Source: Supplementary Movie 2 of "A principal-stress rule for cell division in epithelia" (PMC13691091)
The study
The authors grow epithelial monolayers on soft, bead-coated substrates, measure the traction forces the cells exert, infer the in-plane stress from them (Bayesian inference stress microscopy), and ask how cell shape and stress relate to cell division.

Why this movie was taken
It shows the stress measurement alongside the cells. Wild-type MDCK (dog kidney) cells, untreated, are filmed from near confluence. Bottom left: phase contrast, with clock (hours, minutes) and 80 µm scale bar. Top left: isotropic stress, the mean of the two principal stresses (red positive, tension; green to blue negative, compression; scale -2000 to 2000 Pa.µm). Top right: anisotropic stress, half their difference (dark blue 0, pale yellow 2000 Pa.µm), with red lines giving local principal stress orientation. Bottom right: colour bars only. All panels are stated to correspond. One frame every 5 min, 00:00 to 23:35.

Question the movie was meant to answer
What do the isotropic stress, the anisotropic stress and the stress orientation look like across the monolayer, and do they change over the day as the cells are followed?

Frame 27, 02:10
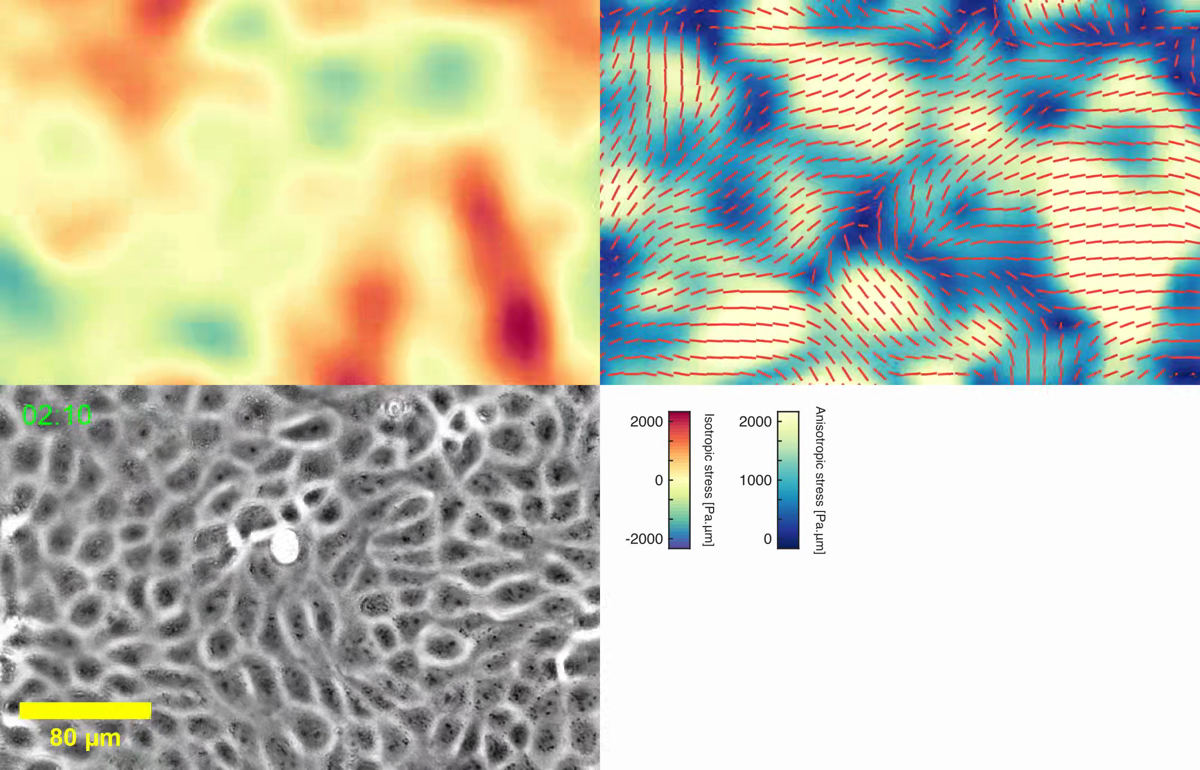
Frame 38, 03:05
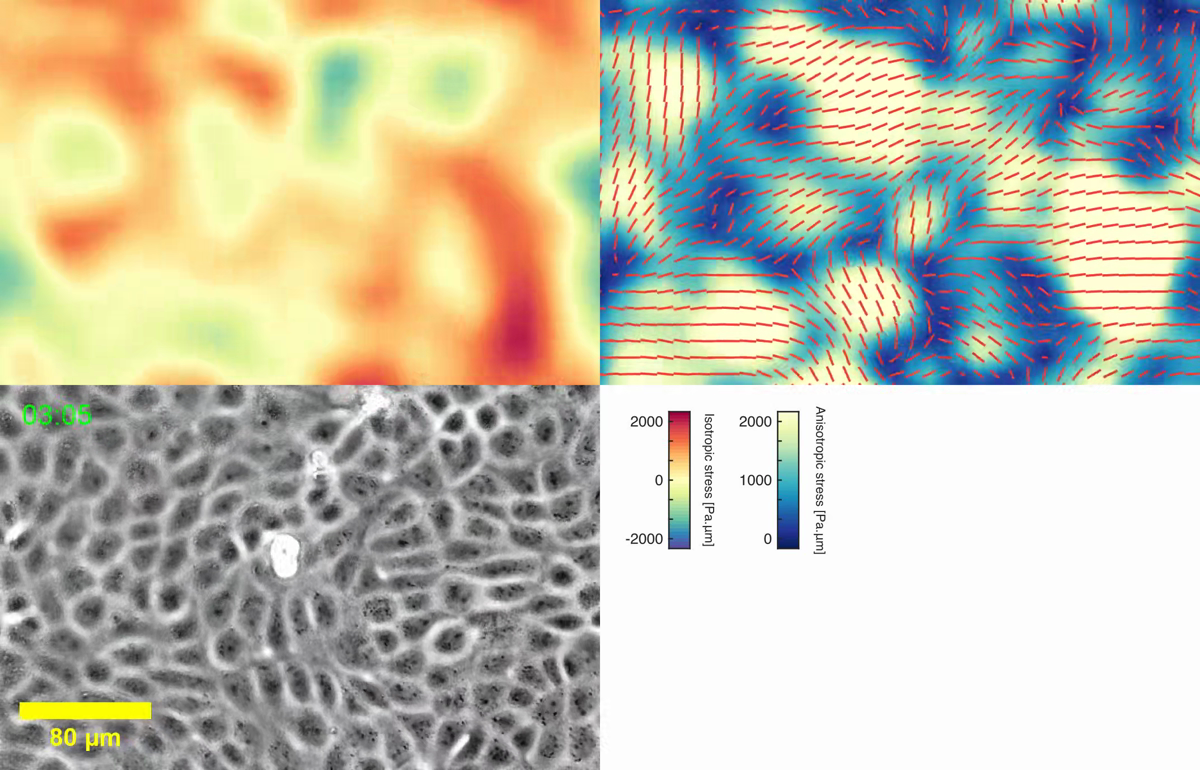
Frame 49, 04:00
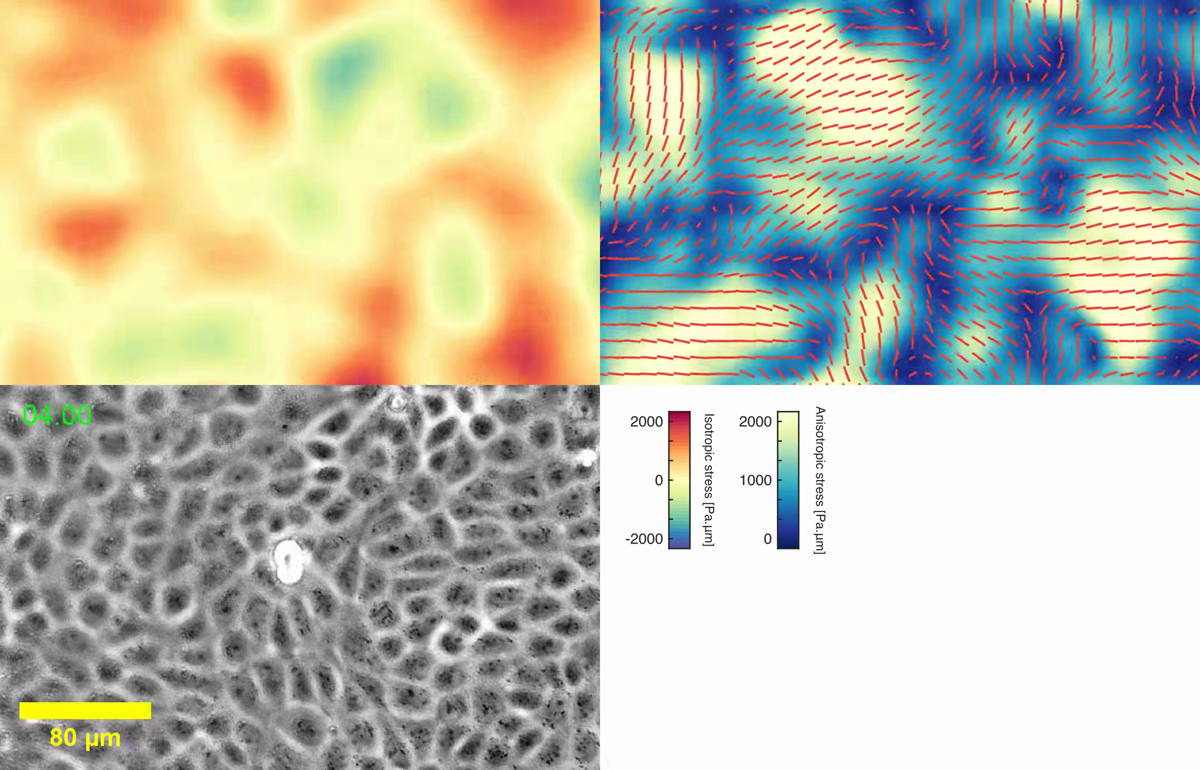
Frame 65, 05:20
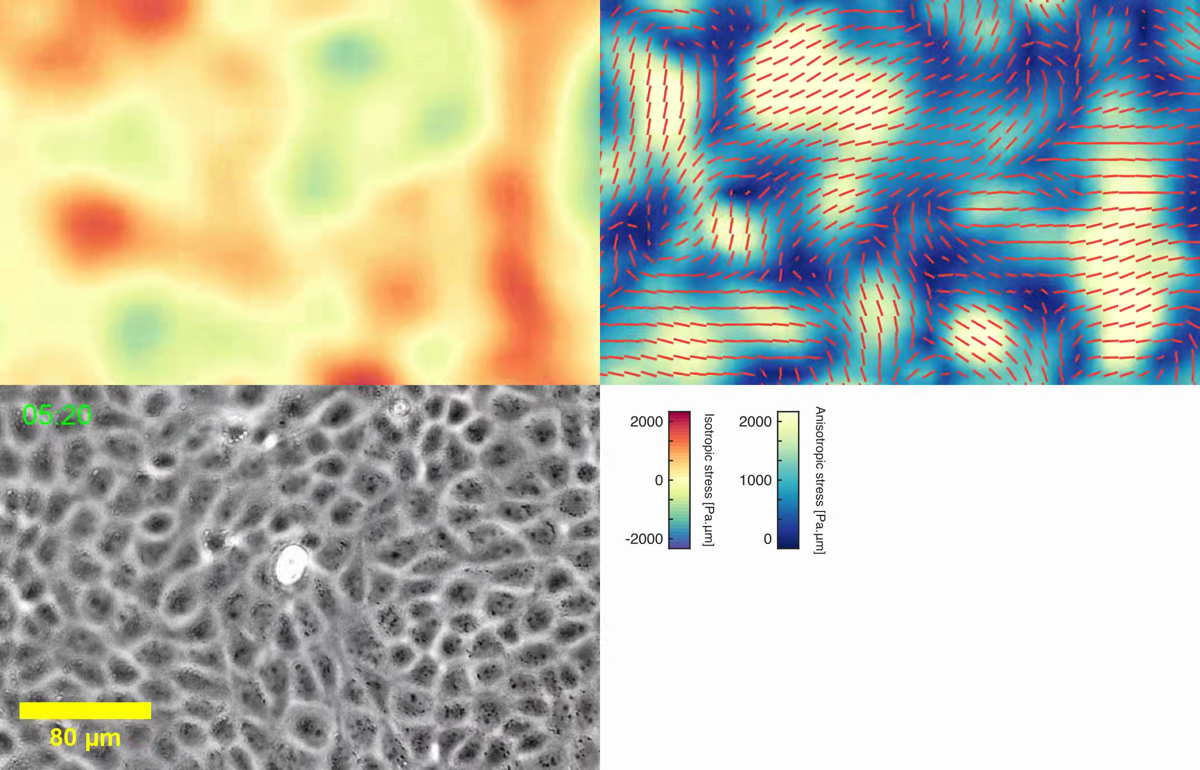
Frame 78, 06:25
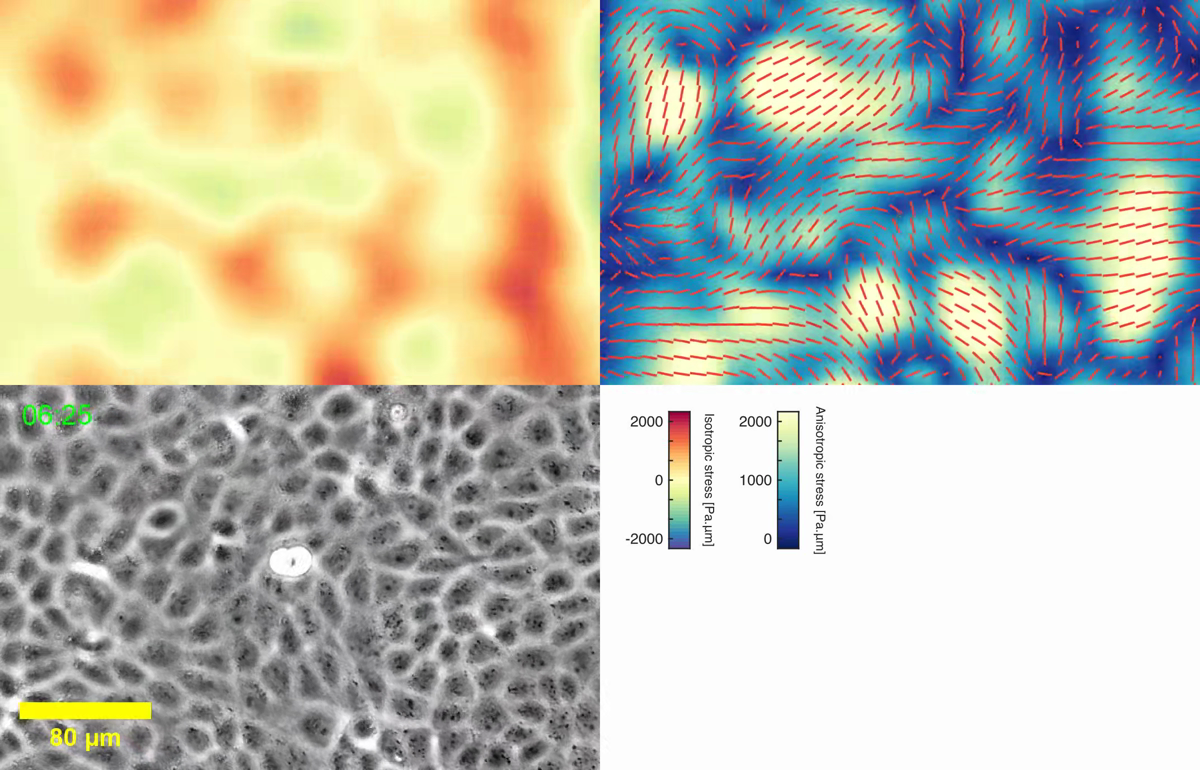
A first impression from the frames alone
Tension ridges run across the direction of strongest pull, so they are seams rather than cables. The steep right-hand band carries a nearly horizontal principal axis. The steep central chain is pulled along a shallow oblique axis, and the lower-central and left-central ridges also lie roughly perpendicular to their axes. Contractile cables or granular force chains would have the pull along their length. Force balance on a substrate allows a stress ridge where opposing tractions converge, so these ridges may mark lines where neighbouring cell groups pull against each other. The notes describe single cases but not this shared rule.

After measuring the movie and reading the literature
Tension ridges are pulled crosswise, mostly by construction
In stress maps of a growing kidney-cell sheet, elongated bands of high tension are indeed pulled across rather than along their length, but scrambled forces run through a rebuilt version of the same calculation give about two thirds of this bias, and short contractile cables would give it too.

Missing tests first: the original tractions, the authors' code and actomyosin images are not available, so the cause of the pattern is untested. The test the first reader named, random tractions through the same inference, was run on a rebuilt version and went largely against a special rule.

An epithelial sheet pulls on its substrate, and the stress inside it is calculated from those pulls. The first reader noticed that elongated bands of high tension seem stretched across their length. That is correct in this MDCK movie: 49 of 53 ridges have axes more than 45 degrees off the ridge, 40 of 53 more than 60, and all 72 sampled frames agree. The six named cases lie at 74-82 degrees. Taking rods from the opposite place removes the effect and mirroring them reverses it on oblique ridges. MCF10A shows it in 16 of 18 ridges; N/TERT1 only in 21 of 33, fading late.

The meaning is more ordinary. Where tension falls off on both sides of a line, the stress across the line must change to balance converging tractions, and inference that chooses the smallest stress links ridge and axis. Scrambling the phases of the movie's own reconstructed tractions still gives S -0.42, against -0.60 unscrambled. In the other two movies, crest strength falls within the jointly scrambled range.

Crosswise pull does not exclude cables: a simulated contractile pair 20-40 um long is blurred into a lobe lying across its own axis. Traction converging from both flanks (86% of crest points) nearly restates the ridge. "Seams between cell groups" is possible but no groups were delimited.

A residue survives. No MDCK null of 60 reached the observed crest order, nor the weakness of compression troughs (+0.19 against +0.42). The asymmetry exceeds every jointly scrambled null in all three movies, though with independent scrambling 3 of 40 N/TERT1 nulls match it, and direct pixels in N/TERT1 show no clear asymmetry. Contractile pairs produce such asymmetry in simulation; filtering, edges and imperfect reconstruction are not excluded.

The paper draws the same geometry without stating it. In Fig S10a the mean band of maximum stress around 1478 dividing cells runs across its own stress arrow before and at division; in Fig S7a tension arms around -1/2 defects lie across the axes. So crosswise tension around divisions should not be read as a separate biological signal without a scrambled-traction control. The isotropic and anisotropic panels are partly redundant (r 0.35-0.55). Deciding tests: phase-scrambled nulls in the authors' code over all 24 MDCK movies, and actomyosin imaging on ridges.

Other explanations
1. Seams where neighbouring cell groups pull against each other. For: reconstructed tractions point in from both flanks at 86% of MDCK crest points (83% MCF10A, 77% N/TERT1). Against: close to a restatement of the ridge (divergence negative on 98-100% of crest points). Cell groups were never delimited: untested, 0.25.
2. Contractile cables. The first reader excluded them because pull is not along the ridge. That exclusion fails for short cables: one simulated contractile pair 20-40 um long is inferred as a tension lobe ACROSS its axis; pairs of 60 um or more give a weak ridge along it with peaks nearer the ends. A population of 60-120 um pairs still gave crest S -0.34 to -0.41. Short cables crossing the ridge about 0.35 as contributor; one long cable along the ridge disfavoured.
3. Static reference pattern. For: -0.24 with half-movie shift. Against: -0.46 after time-mean removal. Contributes; 0.15 as main cause.
4. Mis-extraction, y-flip or horizontal bias. Against: flip, rotation and oblique-crest controls. 0.03 as main cause.

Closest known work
PMC13691091 (source, opened) is nearest: Figs S7a and S10a contain the crosswise geometry around defects and divisions. What is left: stating it for all ridges, the scrambled-traction null, and the crest-trough asymmetry.
PMC3585344 (monolayer stress microscopy limits; passages opened): same force balance closed by compatibility; no ridge-to-axis angle in passages read.
PMC11059169 (stress-shape misalignment; passages opened): MDCK principal-stress directors against cell shape, contractile and extensile domains; not stress ridges against stress axes.
PMC8248623 (pyTFM; passages opened): recovery of synthetic stress magnitude, not ridge orientation.
PMC11077009 (stress chains in model monolayers; abstract only): isotropic stress percolation, no axis given.

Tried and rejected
Rod flip, place-rotation and time-shift controls; static-field removal; one long cable along the ridge. A Riesz transform predicting the deviatoric field from isotropic stress alone gave r 0.35 MDCK, 0.55 MCF10A, 0.43 N/TERT1 (0.08-0.13 with half-movie shift): partial redundancy only, which speaks against a purely trivial rule. A higher longitudinal traction share does not explain the MDCK excess: div2/curl2 1.00, and joint scrambling, which keeps it, falls short. Re-inference reproduces the maps imperfectly: isotropic r 0.89-0.91 and rods <cos2> 0.80 for MDCK, 0.87 and 0.62 for N/TERT1; N/TERT1 S rises from -0.19 in pixels to about -0.45, so its null test is the least reliable. Scrambling assumes a periodic window, which may leak at edges. Not runnable here: the original tractions, the authors' own code, the other MDCK movies, actin on the ridges.

